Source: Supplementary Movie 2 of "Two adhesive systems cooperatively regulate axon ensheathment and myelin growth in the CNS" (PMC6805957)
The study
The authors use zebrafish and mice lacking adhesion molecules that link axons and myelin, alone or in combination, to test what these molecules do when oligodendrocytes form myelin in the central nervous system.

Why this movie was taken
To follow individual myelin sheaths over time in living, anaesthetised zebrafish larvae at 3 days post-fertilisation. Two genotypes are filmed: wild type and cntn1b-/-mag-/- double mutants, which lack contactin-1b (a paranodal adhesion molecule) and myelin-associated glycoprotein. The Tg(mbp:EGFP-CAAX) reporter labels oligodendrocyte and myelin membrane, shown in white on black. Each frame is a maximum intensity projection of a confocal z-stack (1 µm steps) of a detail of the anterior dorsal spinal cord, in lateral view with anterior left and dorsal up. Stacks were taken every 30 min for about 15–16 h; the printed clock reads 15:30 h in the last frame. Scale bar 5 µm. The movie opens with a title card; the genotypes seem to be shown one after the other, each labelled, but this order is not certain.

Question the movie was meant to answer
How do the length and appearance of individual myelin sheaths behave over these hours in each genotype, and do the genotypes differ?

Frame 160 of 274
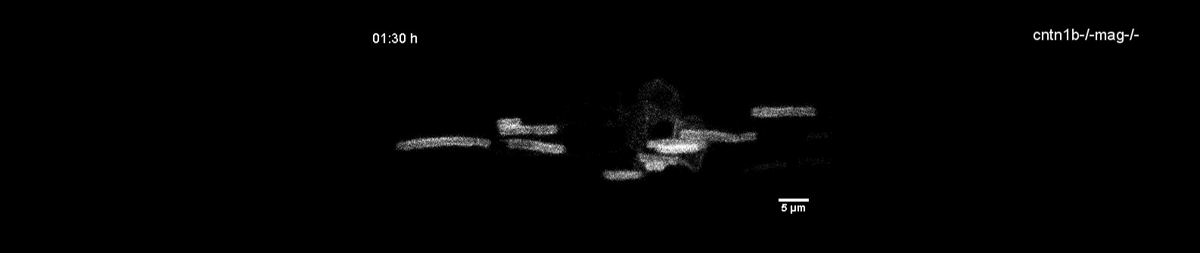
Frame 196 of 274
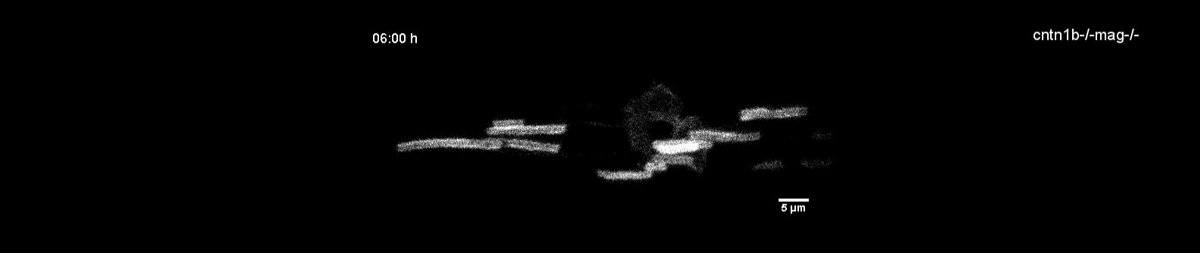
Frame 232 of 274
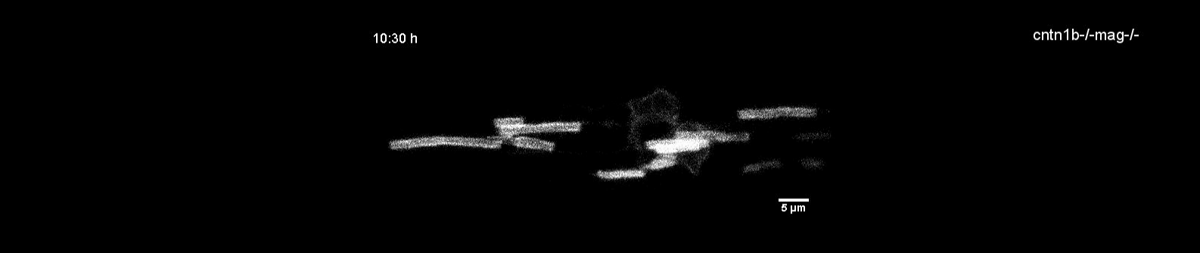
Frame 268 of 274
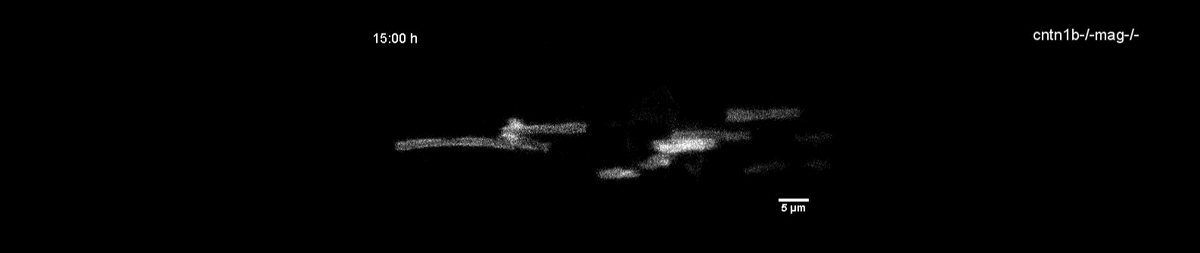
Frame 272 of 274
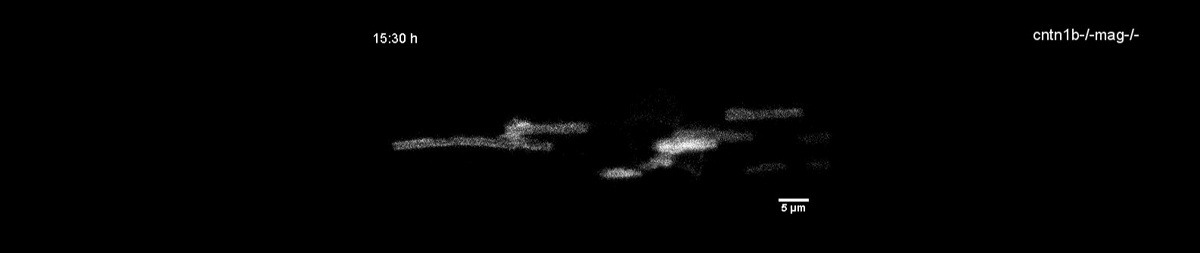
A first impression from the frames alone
Mutant sheaths gain length mainly at the ends facing their own cell body, the reverse of the wild-type pattern. The frames suggest that the most productive mutant edges point toward the soma. The posterior end of the longer stepped sheath and the anterior end of the dorsal posterior sheath each move roughly 6 µm inward over 15.5 h (read from the contact sheets). The far anterior sheath also gains mainly at its posterior end. The outer ends are nearly static or withdraw. In the wild-type cell the large visible gains are outward and anterior. The short anterior sheath is an exception, because its soma-facing end withdraws. It is inference that, without contactin-1b and MAG, the edge nearest the process that supplies membrane is favoured, or that outer edges cannot hold what they gain. Free space toward the soma in this sparse cell is a simpler alternative. The notes treated these movements as sliding or offset growth and did not relate direction to the soma.

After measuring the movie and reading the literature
Soma-facing sheath growth in one mutant field only
In one double-mutant zebrafish field, three of four measurable myelin sheaths gained length mostly at the end facing the visible cell body and the fourth lost length there, but sheaths of a related double mutant were mixed, so a rule for the mutants is not shown.

The tests that would decide this cannot be run here: there is only one cntn1b/mag field, axons are unlabelled, process attachment is unresolved in the mutant and single mutants are not filmed. The one repeat that could be run, in the sister double mutant caspr/mag, came out mixed.

A myelin sheath has two ends, one usually facing the cell that made it. The first reader proposed that without contactin-1b and MAG the facing end does most of the growing, the reverse of wild type. In this field that holds for three of four measurable sheaths. The longer stepped sheath advances 4.7-4.8 µm toward the soma in 15.5 h. The dorsal posterior sheath advances 5.2-5.3 µm but loses 2.5-2.8 µm outside, so about half of this is sliding. The far anterior sheath gains about 3 µm inward and 1.1-1.7 µm outward. The short anterior sheath withdraws 2.5-2.7 µm from the soma side. Three thresholds agree for the tracked ends, and the far anterior inner end was read by hand.

In caspr/mag, two of six sheaths favour the inner end, three the outer and one is ambiguous. The largest clean gains, 5.7-5.9 and about 3.5 µm, are outward. One more sheath seems to run inward but meets a neighbour and was not counted. Over both mutants this is five inner, three outer and one ambiguous of nine, which is no clear rule, and the two genotypes may differ.

Wild type does support part of the reader's contrast. An isolated sheath in Movie 1, with both ends visible, gains about 6 µm outward and 1 µm inward, although its process meets the inner end and dark space lies in that direction. Higher thresholds understate the outward gain because its outer part is thin. In the main movie a small ventral sheath also grows outward, while a posterior sheath moves about equally both ways, and most other inner ends are hidden. The Movie 1 sheath counts against my earlier preference for free space as the explanation.

I therefore favour, at about 60 %, individual movement of sheath ends plus sliding, without a soma-directed rule. That cause is inferred. A mutant bias confined to cntn1b/mag remains possible at about 10 %.

The paper shows this field in Fig. 2e and plots total length and rate. Supplementary Fig. 3 shows the Movie 3 fields and retractions, and Supplementary Fig. 2 sheath numbers and lengths. None separates the ends. The nearest other paper opened links zebrafish sheath growth to axonal activity beside sheath ends. What is new is only a set of end-by-end measurements in few sheaths, so interest is low.

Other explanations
1. Soma-directed bias from loss of contactin-1b and MAG. For: 3 of 4 sheaths in the field; wild type outward in 2 of 3 scorable sheaths (small ventral, Movie 1), about equal in the third. Against: one mutant sheath reverses; caspr/mag 2 of 6; sliding makes up about half of one case; one field. ~10 %.
2. Free space toward the soma. For: dark space ahead of the stepped and dorsal posterior inner ends; far anterior end stops gaining visibly on meeting its neighbour. Against: the Movie 1 wild-type sheath had such space and scarcely used it; axons unlabelled. ~15 %, as the main cause.
3. Growth at the process-attachment end, in mutants only. For: faint processes reach the stepped sheath near its advancing end, and the wild-type process end is the quiet one. Against: the short anterior sheath also seems to have a process and withdraws; attachment is unresolved in projections. ~10 %.
4. Drift, bleaching or threshold artefact. Against: three thresholds agree for the main mutant ends; soma stable by; authors drift-corrected. ~5 % for the main ends. Local tissue shear may add up to ~1-1.5 µm in the first 2.5 h, when several ends shift anterior together.

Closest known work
Nearest: PMC6805957 (source, opened in passages and figures): same sheaths, total length and rate. Left as new: only the end-by-end measurements, in one field.
PMC8445327 (opened in passages): nascent zebrafish sheaths grow or shrink, with growth correlated with vesicle fusion beside their ends. Same: local axonal influence at sheath ends. Differs: wild-type axons, no soma direction.
PMC6912162 (opened in passages): processes of one oligodendrocyte behave independently; Neurofascin loss. No inner/outer scoring found.
PMC13298782 (opened in passages): time-lapse of cntn1b/mag and related mutants; sheath number, retraction, cell death. No inner/outer scoring found.
PMC7523326 (opened in passages): sheath growth by axon subtype; no soma direction found. PMC10198724 (opened, search words gave no match). PMC13676743 (abstract only, not opened): process distance from soma and ensheathment, static EM.

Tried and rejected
Far anterior inner end: automatic tracking fails after ~4 h when the gap to its neighbour fills; read by hand. Wild-type upper anterior, upper posterior and late lower posterior ends jump to overlapping sheaths. Lowest anterior end failed; a check used. First caspr/mag S1-S3 edges were caught by noise and redone. S4 and S7: one end overlaps another sheath, not paired; their outer ends gave -0.9 and +0.1 to +0.2, and S7's inner end appears to run inward ~6-7 µm but meets another bright sheath. If counted, S7 would favour the inner end.
Movie 3 wild-type lower group: overlapping sheaths; outer moves outward ~1 µm, inner end is +31 px at one threshold and about -13 px at another, not scored. Movie 1 sheath was first tracked from a wrong starting point and redone. Soma registration in Movies 1 and 3 (wild type) reached its search limit, so those ends are not soma-corrected. Sheath ownership by a soma is inferred from position in all fields, except that a visible process reaches the Movie 1 sheath.

